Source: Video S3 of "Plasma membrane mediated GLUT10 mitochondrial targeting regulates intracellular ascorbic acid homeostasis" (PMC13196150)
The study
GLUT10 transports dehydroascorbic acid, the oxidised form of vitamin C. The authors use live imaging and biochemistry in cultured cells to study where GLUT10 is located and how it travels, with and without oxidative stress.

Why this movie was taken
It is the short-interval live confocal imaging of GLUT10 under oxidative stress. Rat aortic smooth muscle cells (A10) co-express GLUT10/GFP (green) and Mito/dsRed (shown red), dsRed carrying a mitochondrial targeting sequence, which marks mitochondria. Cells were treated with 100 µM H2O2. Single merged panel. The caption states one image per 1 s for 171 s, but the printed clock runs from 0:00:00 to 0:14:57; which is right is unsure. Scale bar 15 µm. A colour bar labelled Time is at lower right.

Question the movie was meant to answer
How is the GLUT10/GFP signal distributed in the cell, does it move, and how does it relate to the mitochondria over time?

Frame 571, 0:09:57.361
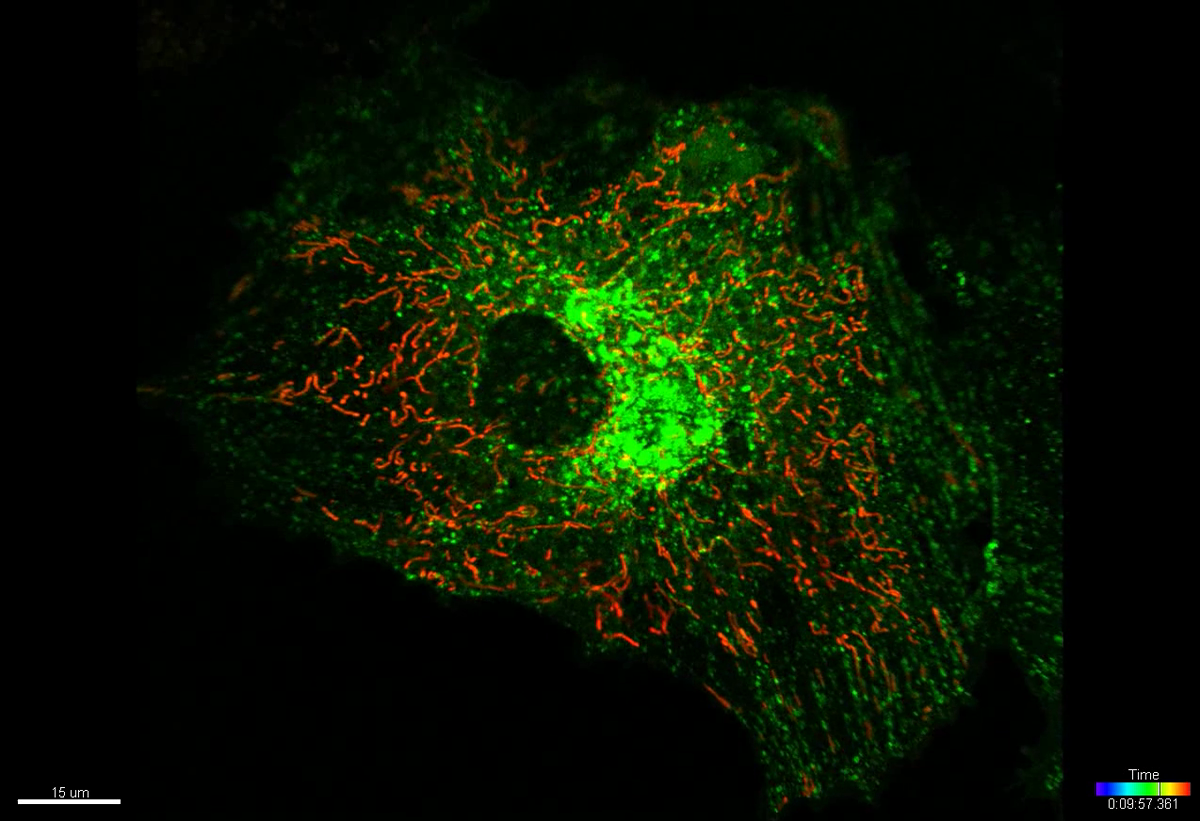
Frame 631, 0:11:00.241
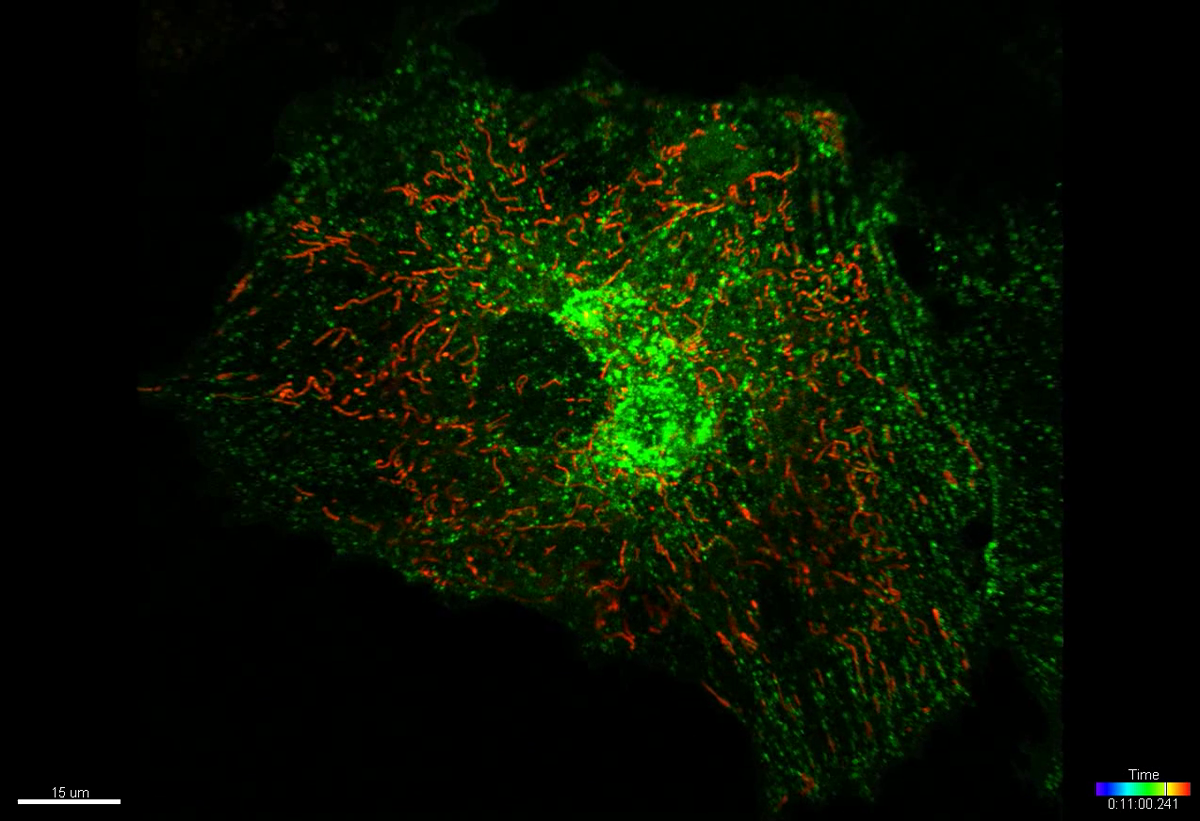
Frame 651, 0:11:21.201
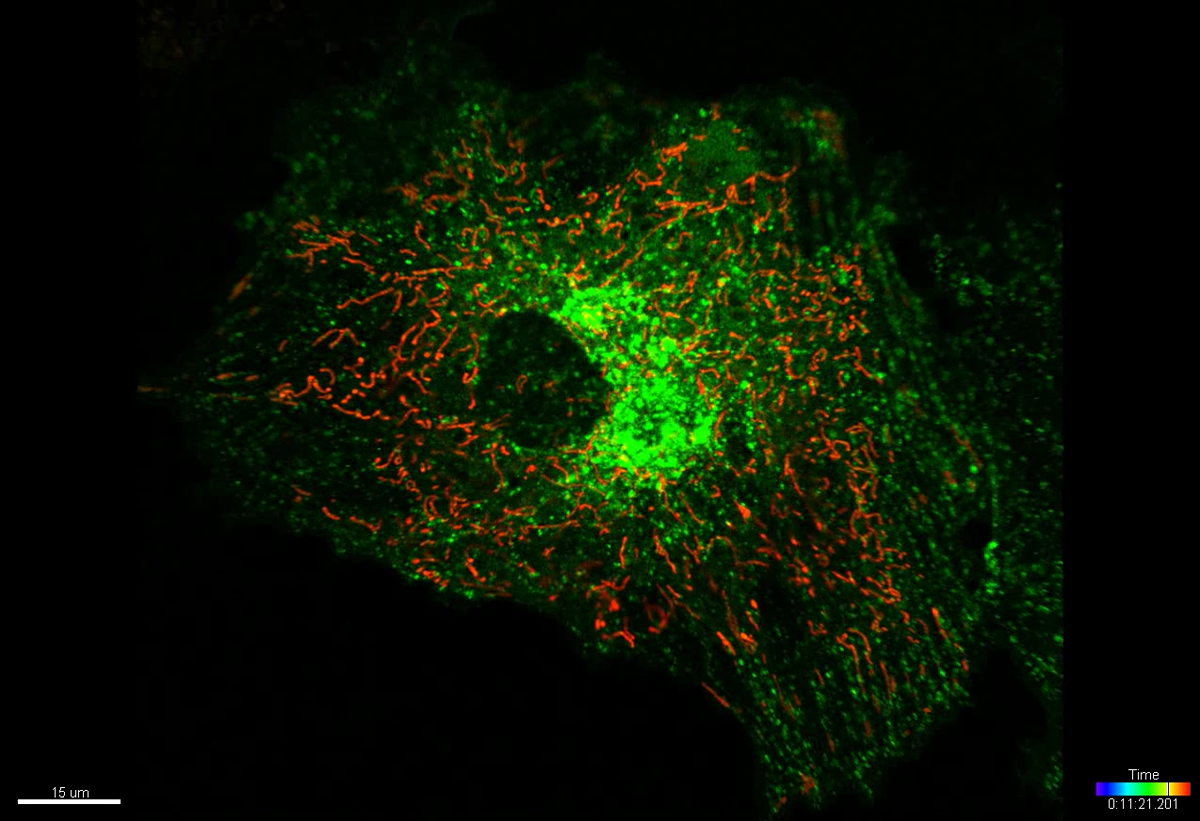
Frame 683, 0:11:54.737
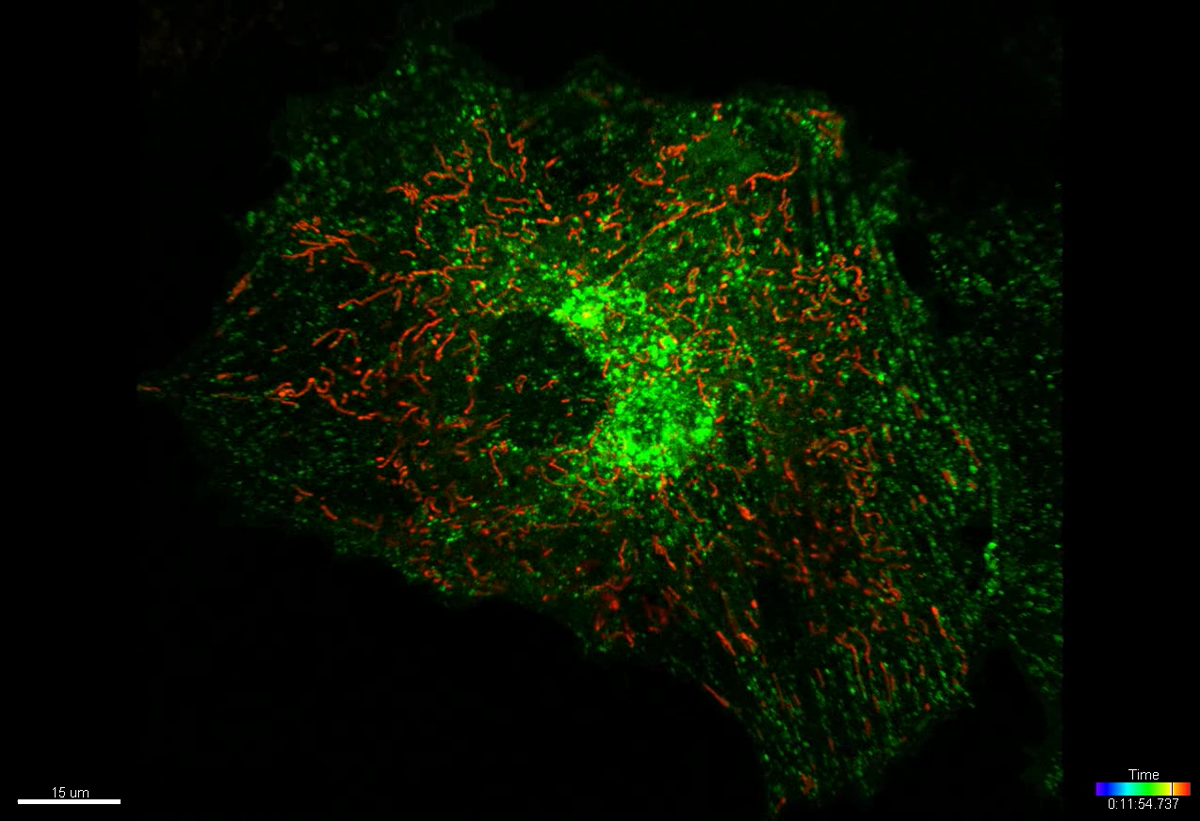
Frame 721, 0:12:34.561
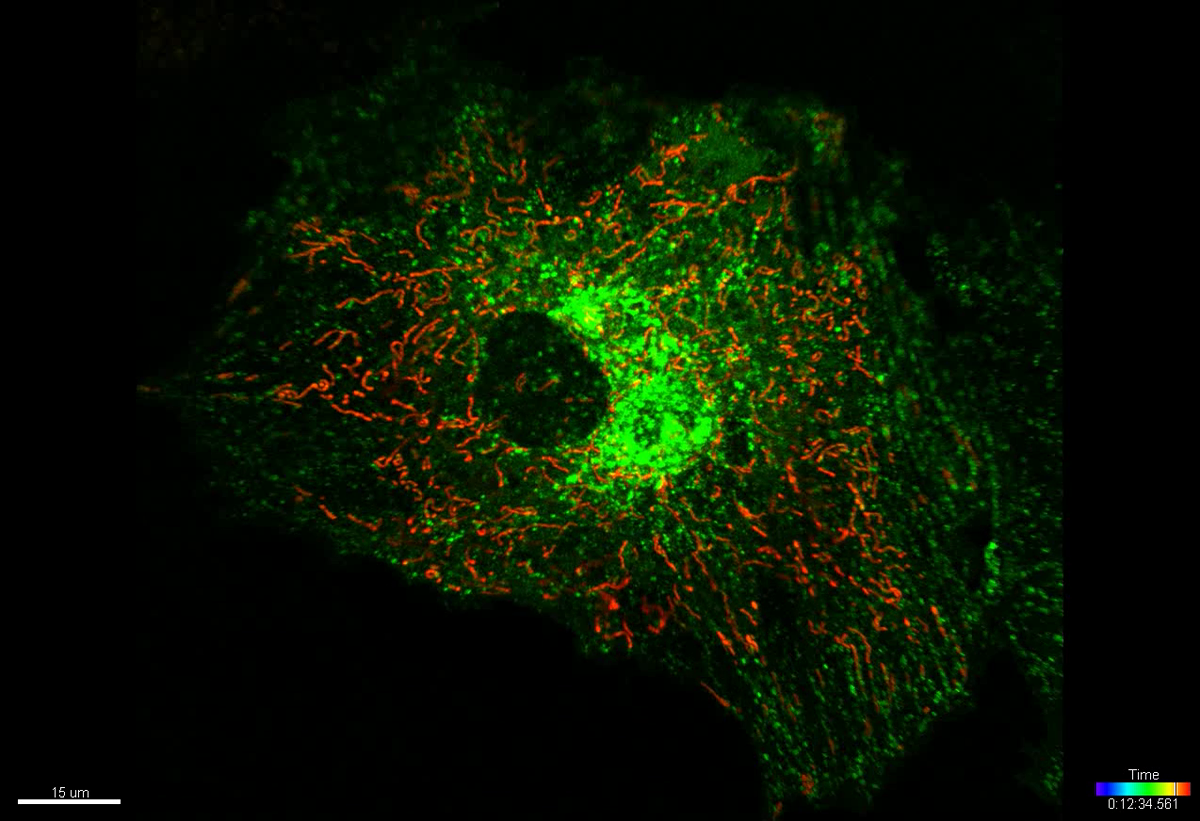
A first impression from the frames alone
GLUT10 carriers repeatedly pause at or near what may be the same mitochondrial tip, including one that leaves and returns. Seen (tracked in the notes): one GLUT10 structure leaves a mitochondrial tip near 9:02, travels about 7 µm, reverses and returns to within about 1 µm by 9:51. Near 12:03 another spot runs about 4.5 µm and waits about 15 s roughly 1 µm short of a tip already flanked by GLUT10. Established: reversals and runs at about 0.45 µm/s fit opposing microtubule motors, and organelle contacts can hold vesicles. Inference: the tip may be a docking site that visits one carrier at a time. Population statistics would miss this, because puncta overall lie near mitochondria no more often than chance. A microtubule crossing or track end at the tip would look the same.

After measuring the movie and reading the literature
Carrier waits beside a GLUT10 spot, once
In one cell, one GLUT10 carrier ran up and waited beside another GLUT10 spot near a mitochondrion's end, but the claimed "leave and return" trip could not be traced and carriers showed no detectable preference for stopping at mitochondrial ends.

Docking is untested here: there is no microtubule or endosome label, and no untreated or second dense movie. Of the two episodes claimed, one of two is seen, at one tip in one cell.

The claim is that GLUT10 carriers repeatedly visit one mitochondrial tip, one leaving and coming back. I located a matching tip below the nucleus. Its mitochondrion links by overlap through 120 of 120 images of frames 501-739. A bright GLUT10 spot sits at or near its end for most of that time, although at frames 691-711 it lies 1-1.5 µm beyond the thresholded end.

The late episode is partly right. A second spot comes in from the right at frames 685-691, stands about 1 µm from the resident GLUT10 spot until 697, and appears to leave at 699-703. The wait is 6-15 s. It is nearer the resident GLUT10 spot than the mitochondrial end, which is about 2.4 µm away (dim focus makes that end uncertain). I could follow only 2-2.5 µm of approach.

The early episode is not confirmed. A leftward run is there at 553-561, ending about 2 µm from the tip spot, but no outward leg appears, and material near the turning point comes from the upper right. A path search found no loop of 5 µm or more, while recovering 12 of 15 planted loops; it did link one of at least 4 µm, and a looser search linked longer ones. Such links mean little: chance loops occurred at 73% of mito-free and 87% of on-mitochondrion control points, because carriers lie 1.33 µm apart and move nearly 1 µm between images.

The refuting test was run roughly. Of 417 run-to-pause windows, 34% lay within 1 µm of a mitochondrial end, against 36% for the same tracks while running and 34% of all spots. Against this, sites where runs begin were near ends in 40%, and pauses lay on shafts more than all spots did, though no more than running tracks. The windows overlap and the linker had no planted control, so a small effect could be missed.

The best reading is ordinary two-way motion with pauses; a pause at the resident GLUT10 structure is the next. Opposing motors alone can give runs, pauses and reversals (abstract). The paper already reports slowing and merging at mitochondria, and Fig. S3D shows tracks fanning near a mitochondrial end. Transient endosome-mitochondrion contacts are known. What is left is one anecdotal wait.

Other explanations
A. Newcomer pauses at the resident GLUT10 structure (endosome-endosome encounter) or a shared track end, mitochondrion incidental (about 20%). For: it waits about 1 µm from that spot and about 2.4 µm from the thresholded mitochondrial end. Against: one event, no microtubule or endosome label.
B. Mitochondrial docking or kiss-and-run at this tip (about 7%). For: long-lived tip spot, the paper's slowing inside mitochondria (Fig. S3D-E), slight excess of run starts near ends. Against: no pause excess at ends; the late wait is too far from the end to be contact.
C. Focus or display artefact for the late event (about 3%). For: dimming at 683-705, which may also shorten the thresholded mitochondrion. Against: neighbouring spots stay put while this one moves.
For the early loop alone: identity swap between neighbours (about 85%) against a true loop missed (about 15%; 3 of 15 injected loops were missed and the reader may have meant another tip).

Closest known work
PMC13196150 (source; passages and figures opened): GLUT10 vesicles slow and merge at mitochondria; same cargo, apparently same cell; no tip or return analysis seen.
PMC10890933 (passages opened), the nearest outside paper opened: transient kiss-and-run contacts of transferrin early endosomes with mitochondria, with duration and speed measured; different cargo and cells, no tip docking in the passages read. It cites Das et al. 2016, which I could not open.
PMC10662051 (abstract only): dynein plus kinesin-3 alone give runs, pauses and reversals; purified system.
PMC8076251 (abstract only): endo-lysosome to mitochondrion contacts by distance; different cargo.
Left as new: only one anecdotal wait beside a GLUT10 spot near a mitochondrial end; no new principle.

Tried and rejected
Nearest-neighbour linking near the tip gave no clean loop. A smooth-path search ranked a loop from (548,594), but the path is faint (intensity 10-33) with 1-4 candidates per step; rejected as chance linking. Moving-spot reachability gave loops of 6.5 µm or more at 4%, 32% or 54% of random mito-free points by step limit. Pause test: first run returned nothing, rerun on the second half. My first draft called the late event a wait about 1 µm from the tip; the a check positions show it is about 1 µm from the resident GLUT10 spot and about 2.4 µm from the thresholded end, so I narrowed it. Other tips were not each tested by kymograph.

